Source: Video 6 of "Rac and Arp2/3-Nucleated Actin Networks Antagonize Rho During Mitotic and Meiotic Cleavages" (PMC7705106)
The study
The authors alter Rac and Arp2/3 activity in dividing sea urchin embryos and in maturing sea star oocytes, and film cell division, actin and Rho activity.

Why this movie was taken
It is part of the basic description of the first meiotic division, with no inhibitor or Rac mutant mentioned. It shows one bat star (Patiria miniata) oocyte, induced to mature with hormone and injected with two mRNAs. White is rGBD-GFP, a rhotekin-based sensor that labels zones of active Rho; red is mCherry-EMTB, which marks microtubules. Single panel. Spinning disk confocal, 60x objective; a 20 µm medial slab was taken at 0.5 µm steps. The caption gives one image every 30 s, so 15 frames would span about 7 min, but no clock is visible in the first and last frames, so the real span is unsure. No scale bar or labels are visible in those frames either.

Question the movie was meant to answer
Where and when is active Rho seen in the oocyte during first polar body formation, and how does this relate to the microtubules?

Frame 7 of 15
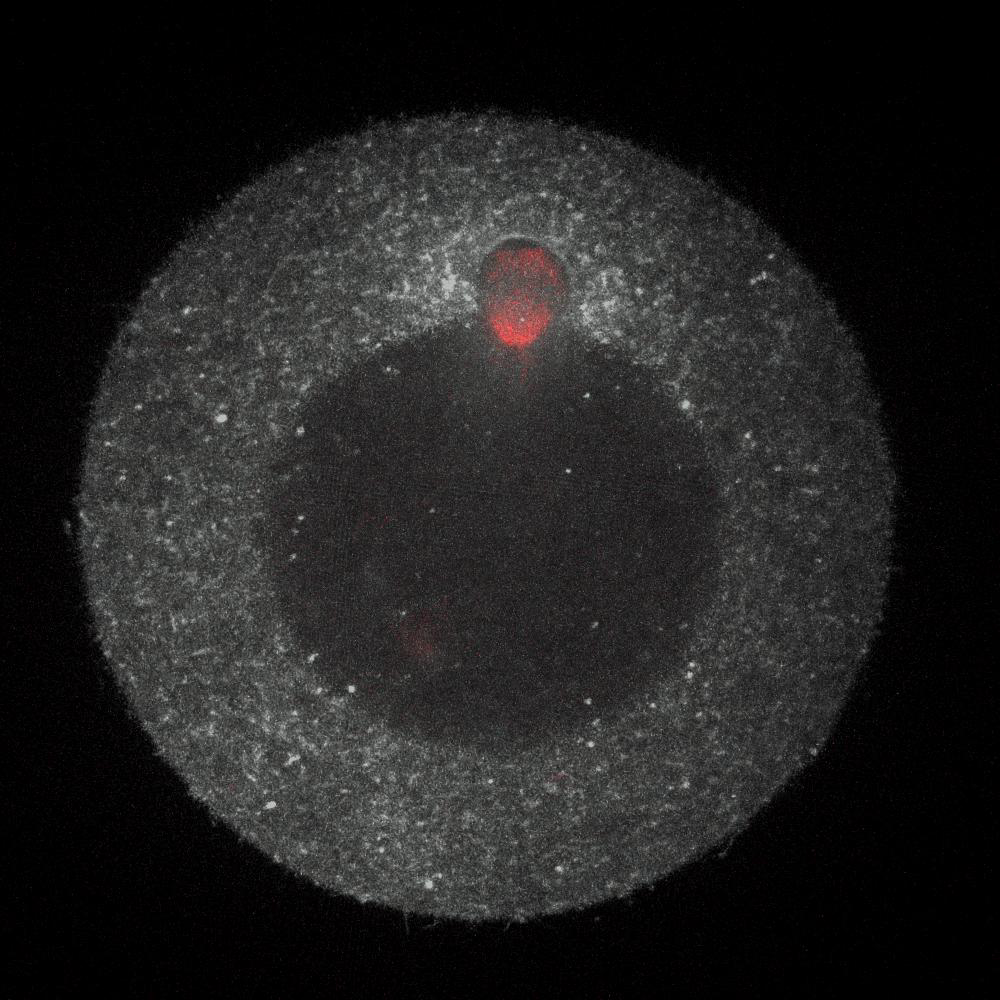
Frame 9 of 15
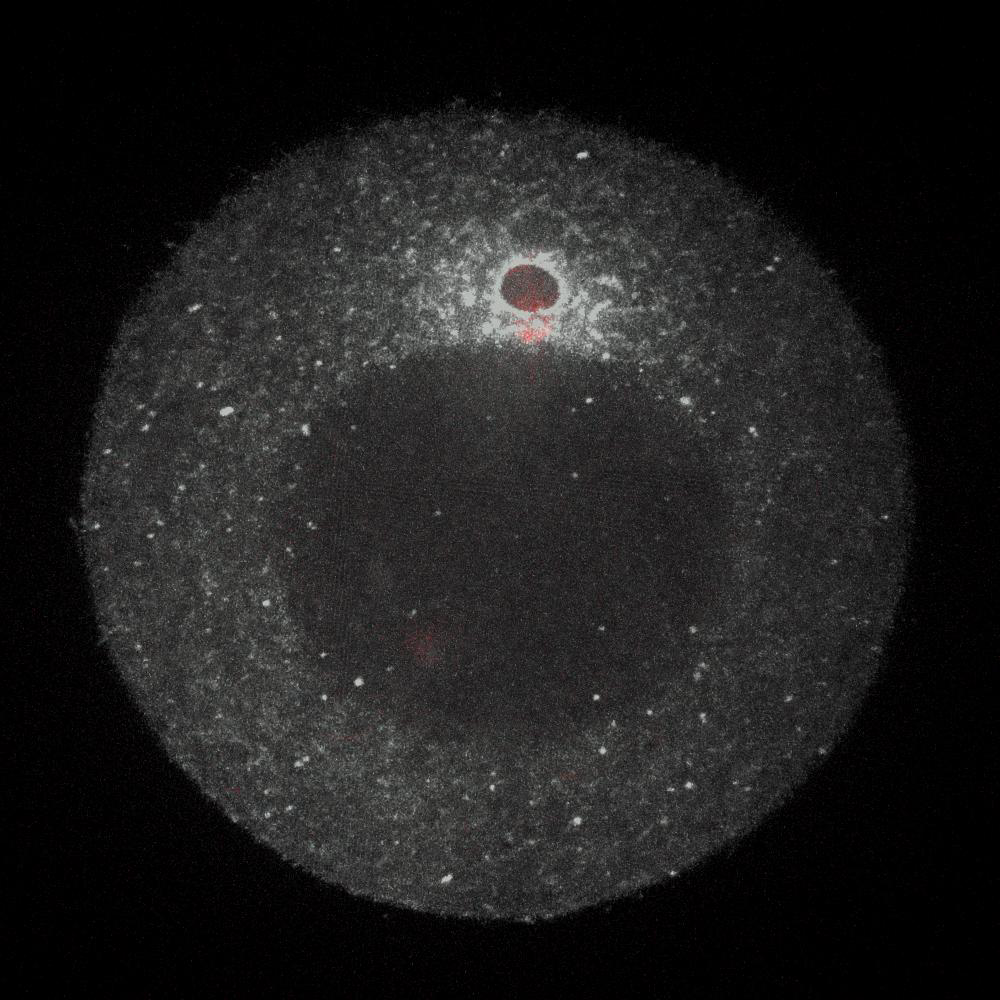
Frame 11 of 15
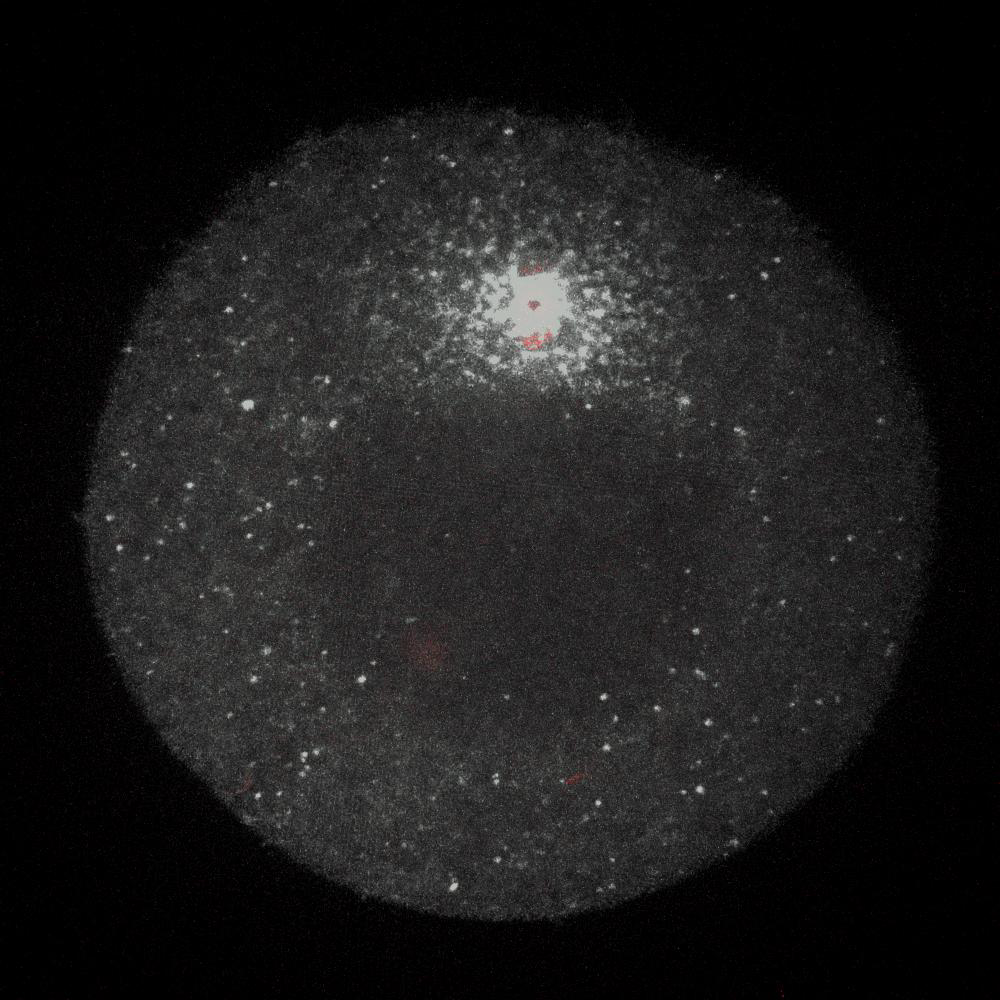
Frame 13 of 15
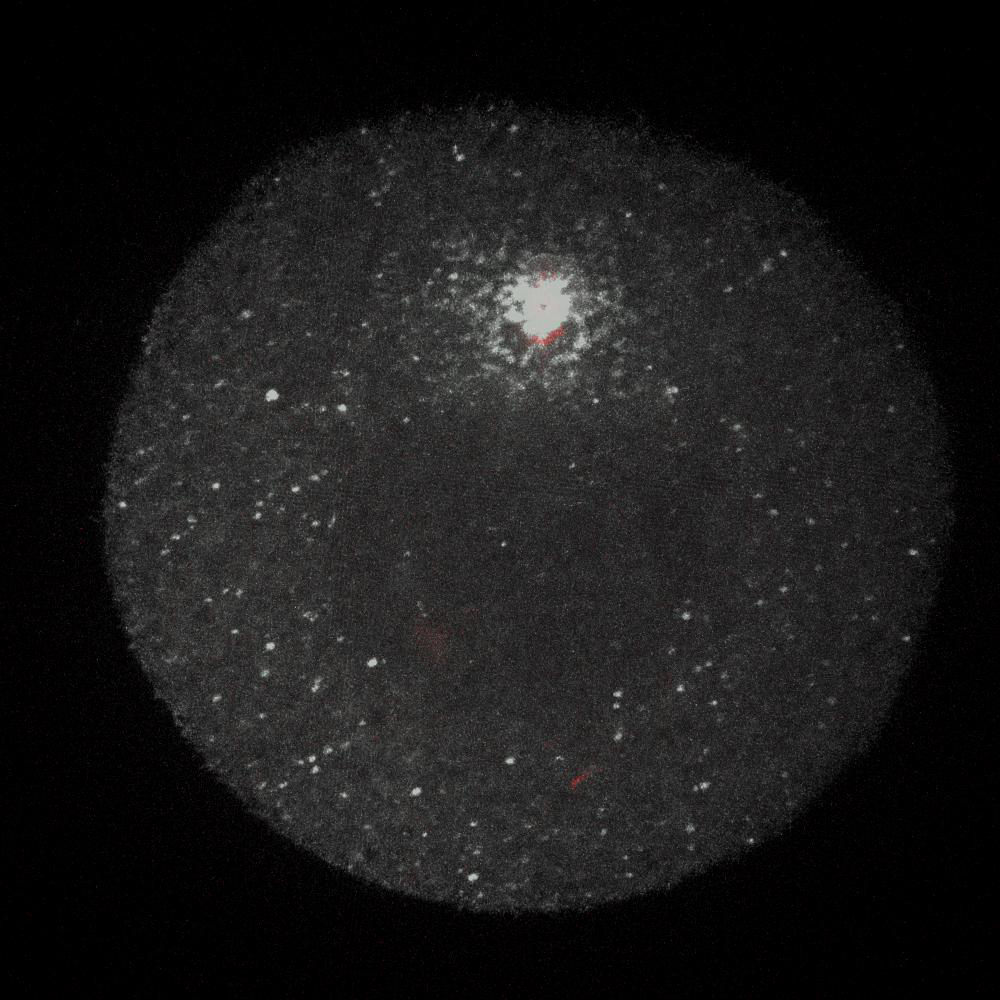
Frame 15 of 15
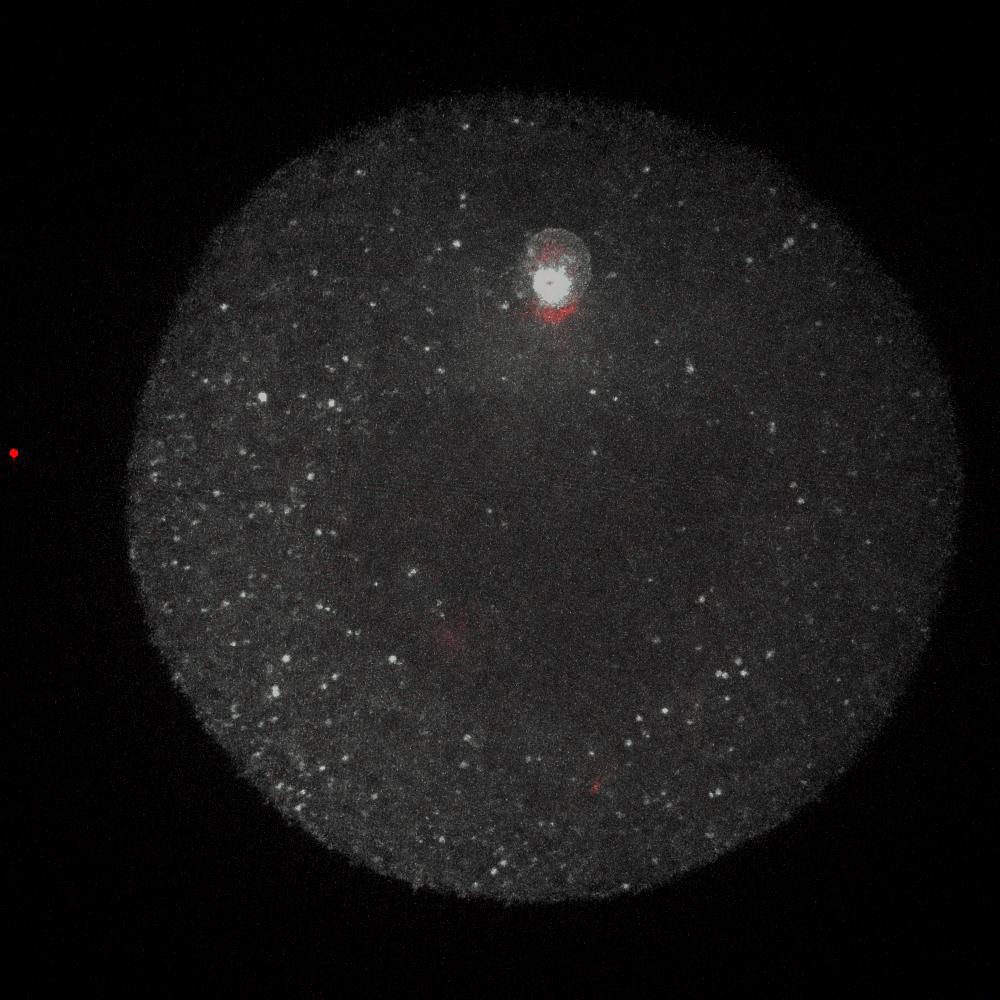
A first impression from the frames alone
Cortex converges on the neck, then recoils. Seen in frames: two long-lived puncta can be followed by eye from frame 9. Their distance to the collar's centre shortens by roughly one tenth and nearly one fifth until frames 12-13, then lengthens again by frame 15. The notes only guessed at cortical flow. Inference: the cortex is pulled toward the neck during closure and is released afterwards, so flow could compact the Rho clusters before inactivation removes them. Surface curvature, projection and landmarks below the cortex could mimic part of this.

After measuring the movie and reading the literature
Egg surface gathers around polar body, then spreads
In one sea star oocyte pinching off its first polar body, the visible surface pattern draws in toward the pinch site for about two minutes and then spreads back out, most likely as the last phase of the known contraction wave that sweeps across the cell.

What could not be tested comes first: there is no depth information, no myosin inhibition and no valid negative control, and the inward phase was not clearly repeated in another oocyte (0 of 2). The following therefore describes one oocyte in projection.

When a sea star oocyte first divides, a wave of active Rho runs to the animal pole and a ring pinches off a tiny polar body. The first reader saw two bright dots near the ring and then move away. That is real: they approach by 13% and 18% by frames 12-13 and go back out by frame 15. It is general around the neck: from frame 9 to 12, 25 of 25 dots within 450 px came closer, and from 13 to 15, 24 of 24 annulus dots moved away. The return is incomplete, with 7 of 10 full-length tracks ending closer. Patch matching, which does not need a neck position, gives area loss up to 11.3% per frame and then gain up to 11.9%, with smaller changes in the far half (-2.2 to +2.8). Drift and rotation do not produce this. Inward strain also appears in frames 1-4, before closure, so it is not unique to closure.

The likely reading is ordinary. The contraction wave arrives at the animal pole, the surface contracts there, and it relaxes as the cell rounds up. The outline of this oocyte flattens and recovers at the same time, and a wild-type Rac oocyte shows the same shape cycle. An actin-labelled oocyte spreads around its neck after closure, in 1 of 1 readable case. Rim texture in the Rac movie is near the noise.

Two parts of the first interpretation are untested. A pull from the ring is not separated from the wave. And compaction of Rho by flow is possible in frames 9-12, but in frames 13-15 the Rho field shrinks by eye while the pattern moves outward, so loss of activity is the likelier cause then. Whether the dots lie in the cortex is unknown, and inner-disc dots moved in too.

The source paper says the wave converges on the pole and plots total Rho signal; Figures 4, 5 and S2 show no surface tracking. The nearest paper, PMC6264906, predicted tangential flow but called it very difficult to measure. What remains new is a tracked inward and outward movement with a Rho label in one oocyte. Original stacks from several oocytes would settle it. Video_7.AVI, captioned as Arp2/3, is pixel-identical to this movie.

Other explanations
1. The closing ring alone pulls the cortex in and lets it go. About 0.15. For: timing matches hole closure. Against: whole-oocyte shape changes at the same time. The long reach seen in a check does not count against it, since it is contaminated by the neck's own motion. No oocyte here has a readable wave without a ring, so this was not tested.
2. Projection or curvature only. About 0.13. For: projected slab, changing outline and changing dark disc; no z data. Against: tilt fails; x strain is -3.0, -5.7, -3.4, then +2.0 and +5.1 % per frame while the outline widens sideways and then narrows, the opposite sign; flattening alone should spread points (inference). Part of the size may still be projection.
3. Drift or rotation of the oocyte. About 0.02: opposite flanks approach each other and the rigid fit fails.
4. Separate question, depth of the puncta: some may be particles below the cortex carried by cytoplasm, about 0.3. Inner-disc puncta also moved in (4 of 4). Brightness cannot decide, since the bright ones look clipped. This would make the dots poor surface marks; the patch matching also uses dimmer pattern, but its depth is not shown either.

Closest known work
Nearest: PMC6264906 (opened). Starfish oocytes; the model predicts tangential cortical flow from a contraction band, and cytoplasm flows animal-ward then reverses. Same phenomenon. Differs: states that tangential surface movement is very difficult to measure and models it; the passages read show no Rho label and no strain map around the neck.
PMC5636809 (opened): moving myosin II band that reaches the animal pole with polar body formation and is switched off at its rear. Same cause; curvature and signal, not tracked surface points.
PMC3832532 (opened): tension near the animal pole rises after bulge onset, maximum at the furrow. Compatible; no tracking in the passages read. It cites Hamaguchi and Hiramoto 1978 on protoplasmic movement, which was not opened and may describe this.
PMC9206115 (opened): Rho and RGA-3/4 in starfish meiosis; no such strain in the passages read.
PMC10709429 and PMC7546906 (not opened, abstract openings): cortical flow toward the cytokinetic ring in C. elegans embryos.
Left as new: a tracked inward and outward movement around the polar body neck with a Rho label, in one oocyte.

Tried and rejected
Automatic neck centres jumped between collar flanks in frames 4-9; hole centres read from enlarged frames were used for 8-10. Simple nearest-spot linking lost puncta and was replaced by patch-guided linking with an ambiguity test. Constant puncta brightness as evidence that they are not Rho patches was dropped: the brightest look clipped. Video_5 pairs 1>2 (+18.6) and 3>6 (-14.7, -31.7, -14.2) gave large but erratic values with few or poor matches and are not used for or against; 2>3 was +1.1 and 6>7 was 0.0. T17N as a negative control was dropped: unreadable at 12>14, exactly where its axis ratio dips to 0.972. CK-666 had almost no animal-side matches during the wave. Video_7 as an Arp2/3 comparison failed: same pixels as this movie.

